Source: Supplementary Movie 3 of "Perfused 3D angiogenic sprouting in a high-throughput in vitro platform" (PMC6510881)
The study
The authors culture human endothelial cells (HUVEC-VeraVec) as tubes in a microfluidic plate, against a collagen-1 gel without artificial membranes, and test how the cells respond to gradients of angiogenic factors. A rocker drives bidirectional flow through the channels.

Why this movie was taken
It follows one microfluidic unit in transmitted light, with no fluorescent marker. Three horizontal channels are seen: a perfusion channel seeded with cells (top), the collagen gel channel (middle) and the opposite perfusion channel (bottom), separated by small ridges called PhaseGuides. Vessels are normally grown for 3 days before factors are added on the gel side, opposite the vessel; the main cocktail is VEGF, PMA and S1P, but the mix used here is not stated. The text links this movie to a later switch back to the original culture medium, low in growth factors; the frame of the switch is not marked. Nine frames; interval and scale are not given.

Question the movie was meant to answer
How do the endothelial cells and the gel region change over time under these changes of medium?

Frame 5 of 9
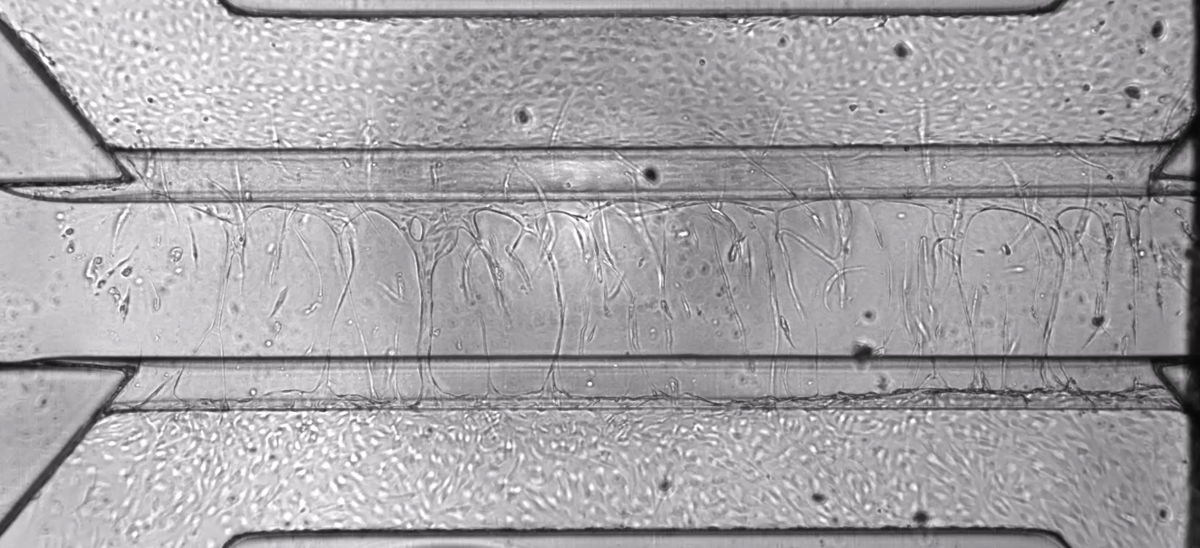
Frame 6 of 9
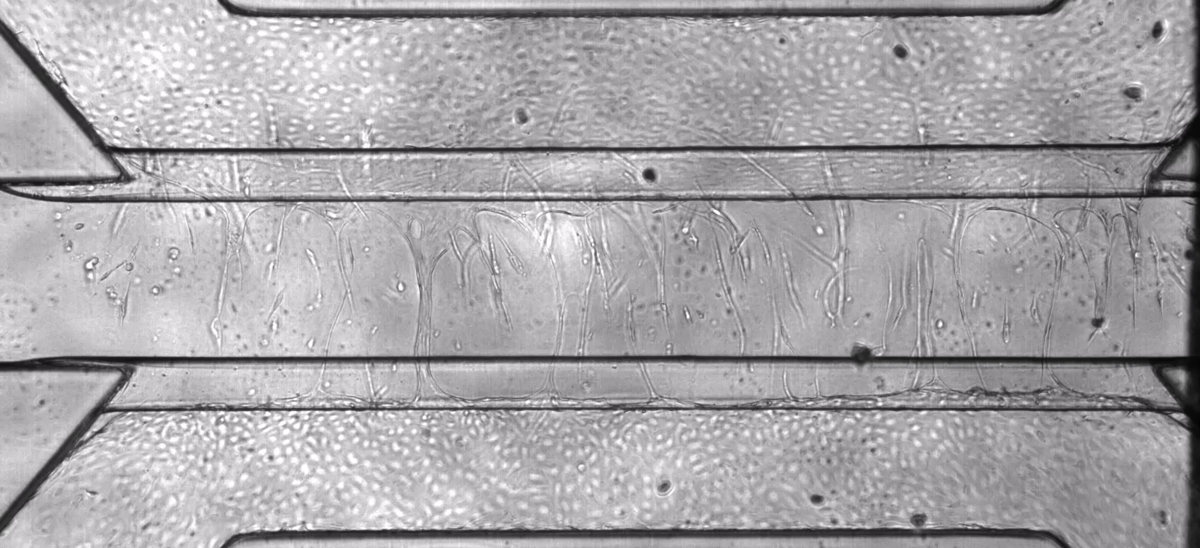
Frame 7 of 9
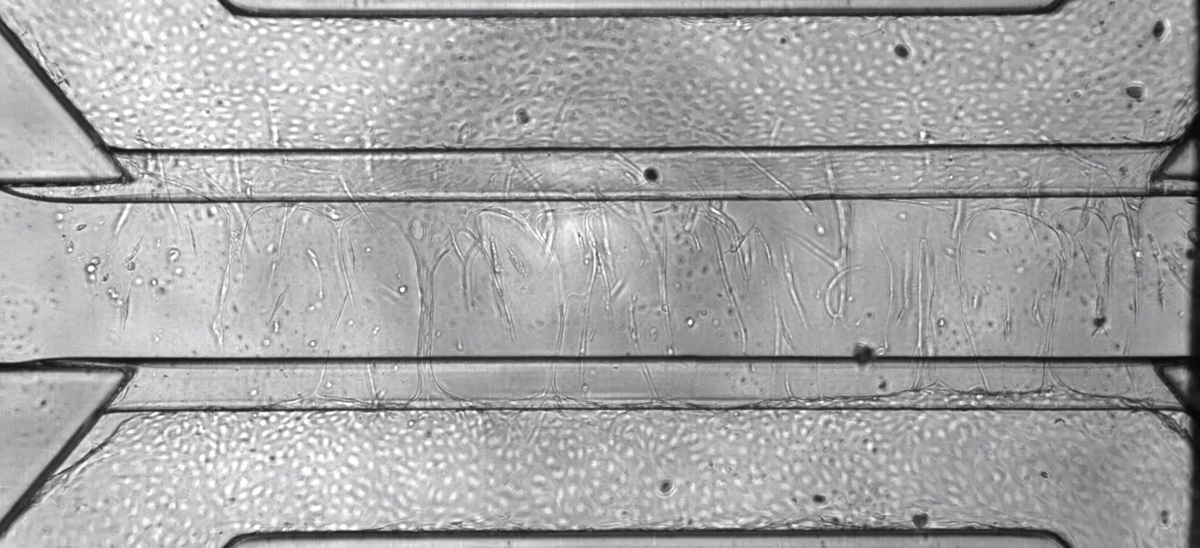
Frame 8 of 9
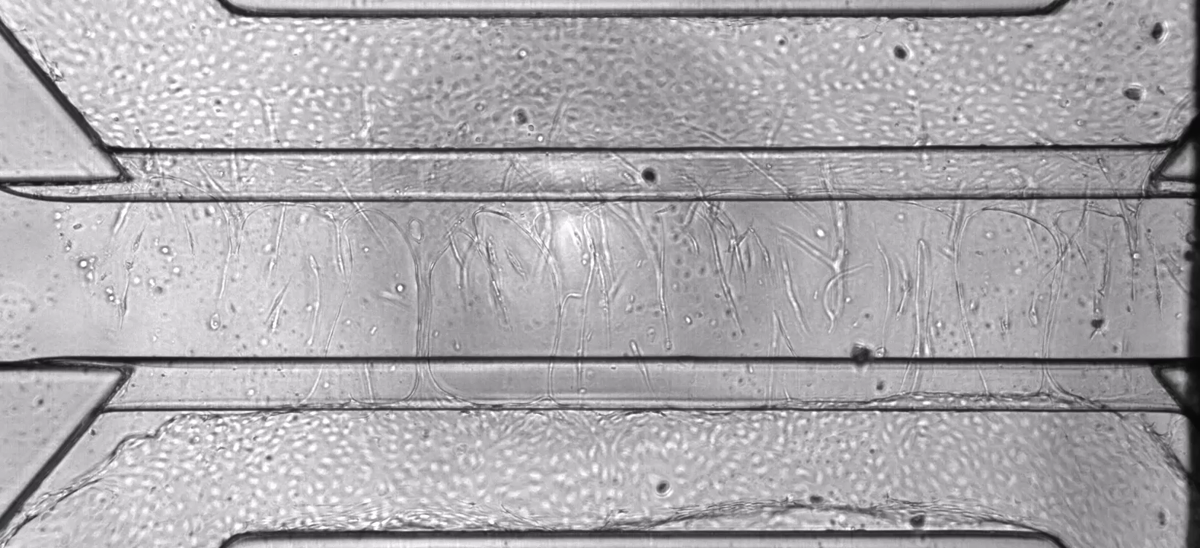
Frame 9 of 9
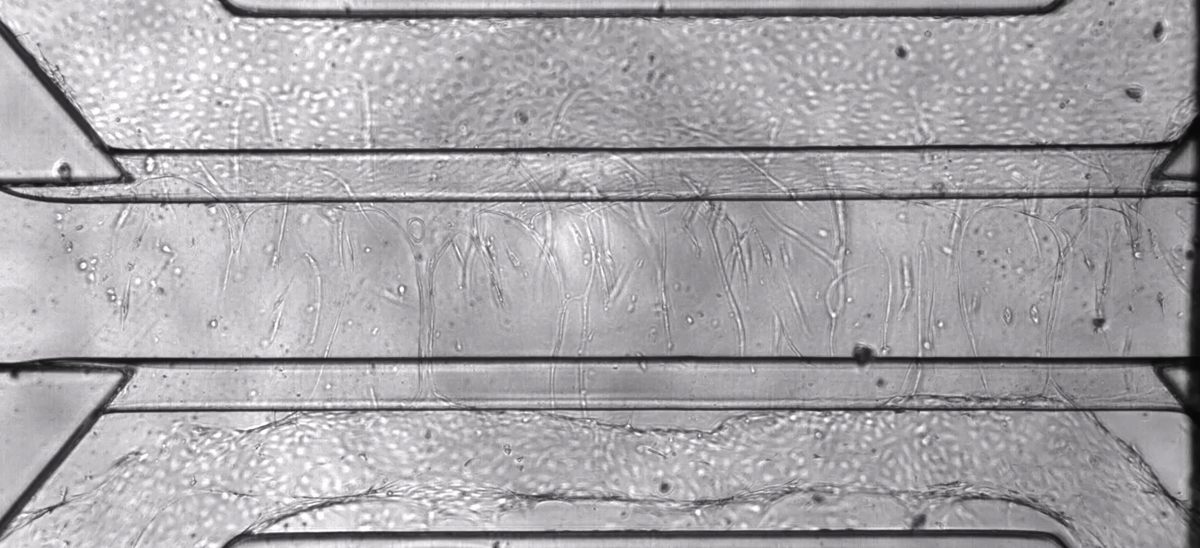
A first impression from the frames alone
The daughter sheet peels off as a joined layer while the parent lining holds. Seen: the far sheet's rim lifts first at the two gel-side corners (6-7). It then folds inward, bows off the outer wall, and by frame 9 has left both the outer wall and part of the gel border, so that the layer narrows in the middle while its cells stay closely packed. The parent lining in the same unit shows no comparable peeling. Inference: tension in joined cells exceeds a weaker anchorage in the daughter layer, perhaps because its channel was not coated or its basement membrane is young. If the layer wraps the channel as a tube, the same images could show a whole vessel constricting and rounding off its corners. The background does not mention this.

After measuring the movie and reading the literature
New vessel lining pulls away from its channel
In one of two units filmed in transmitted light, the new lining formed by vessel cells that crossed a gel lifts off its channel edges as a joined layer and narrows by about a third, but in the other unit it is the original lining that lifts, so peeling is not special to the new one.

Endothelial cells here line a top channel, grow through collagen and then line the empty bottom channel. The first reader saw this second lining pull off its walls as a joined layer while the first stayed put, and suggested the new lining is less well anchored.

The tests that would show a cause (myosin block, stains, z-stacks, coating, no medium switch) cannot be run on these files. The one comparison available, a sister unit, goes against the parent-daughter rule: the daughter peels in one of two transmitted-light units and the parent in the other.

What is seen in the main movie is clear. The new lining fills its channel in frames 5 and 6. Its gel-side corners lift in 6 and 7, the outer edge bows inward in 7 and 8, and by frame 9 it has left 99% of the outer wall and 27% of the gel border measured. Mean width falls from 116 to 80 pixels, with at most one pixel of shift. An automatic detector agrees for frames 8 and 9, but its false-positive floor hides the earlier onset. Cells stay packed, at 52-57 spots per unit area against 5-7 in an empty channel. The count inside the outline falls 26% while area falls 31%, so the layer does not simply compact. The vacated strip still holds some cells and arcs tied to points on the wall.

In the sister movie, MOESM7, the parent opens gaps along its outer wall in frames 3 and 4, lifts about 15 pixels in frame 5 and largely closes by frame 9. Its daughter does not peel; it spreads onto the ridge, although its spot density falls from 56 to 42.5. In MOESM6, one of two connected units has a dim dome at the outer wall. It is only about 30% dimmer than its neighbours and fills with time, so it does not prove a sealed tube.

A joined lining coming off weakly adhesive walls fits both units, and curved rims fit tension, but tension was not tested. Lack of coating does not separate the channels, since the Methods describe none for either. Medium withdrawal cannot be judged, because the switch frame is unmarked.

The paper's passages and figures I opened do not mention detachment. Delamination and contraction of such tubules is in print, under venom. What is left as new is one unit in which it happens in a lining formed by cells that crossed the gel. I take it as a caution for long cultures, of modest interest.

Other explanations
1. Retraction after the switch to low-factor medium (about 30% as a main contributor in main). FOR: late, alongside sprout loss; the text links Supplementary movies 2 and 3 to a switch. AGAINST: switch frame unmarked; MOESM7's parent peels from f3-f4, before its far channel is lined. Not testable here.
2. Weaker or younger daughter anchorage (about 25% as a contributor). FOR: the main daughter's retraction is larger (42 v about 15 px) and progressive, while MOESM7's parent largely recovers by f9. AGAINST: n = 1; MOESM7's daughter is of similar age and holds.
3. Flow, pipetting or medium changes lift the edge (about 25% as trigger). FOR: rocker flow and refreshment every 2-3 days. AGAINST: progressive over frames, on both sides and both corners; but frames are sparse, so single events cannot be excluded.
4. Cell loss shrinks the lining (about 15% alone). FOR: 26% fewer spots. AGAINST: density kept; and in MOESM7 the daughter's density falls 56 to 42.5 with no peeling, so thinning alone does not cause it.
5. Drift, focus or an optical line (under 3%): at most 1 px shift; wall fixed while the rim moves.

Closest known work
NEAREST: PMC11150252 (opened by passages): HUVEC tubules in an OrganoPlate delaminate from the matrix and contract or collapse under Echis ocellatus venom, without much cell death. Same: a joined endothelial layer leaves its support and narrows. Differs: venom, 90 min, seeded tubule. Left as new: only that it occurs without such a toxin, over several frames, in a lining formed by cells that crossed the gel (1 unit).
PMC7370283 (opened by passages): later version of the assay; the channel is pre-coated with fibronectin. No match for detachment.
PMC10745376 (no word match) and PMC9903066 (matches in references only): opened by word search only.
Nine searches gave no report of spontaneous peeling of such a lining; this is a limited search.

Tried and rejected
Drift or focus as cause: rejected. Simple compaction: not supported. 'Daughter peels, parent holds' as a rule: rejected by MOESM7. Missing coating as daughter-specific: not supported. Dextran exclusion as proof of a closed tube: withdrawn, since the dome only dims and fills. Band-pass texture for cell-free gaps: unusable, wall lines dominate. Automatic rim detector: 20-35% false-positive floor in the main parent, so it confirms f8-f9 but not f5-f7.

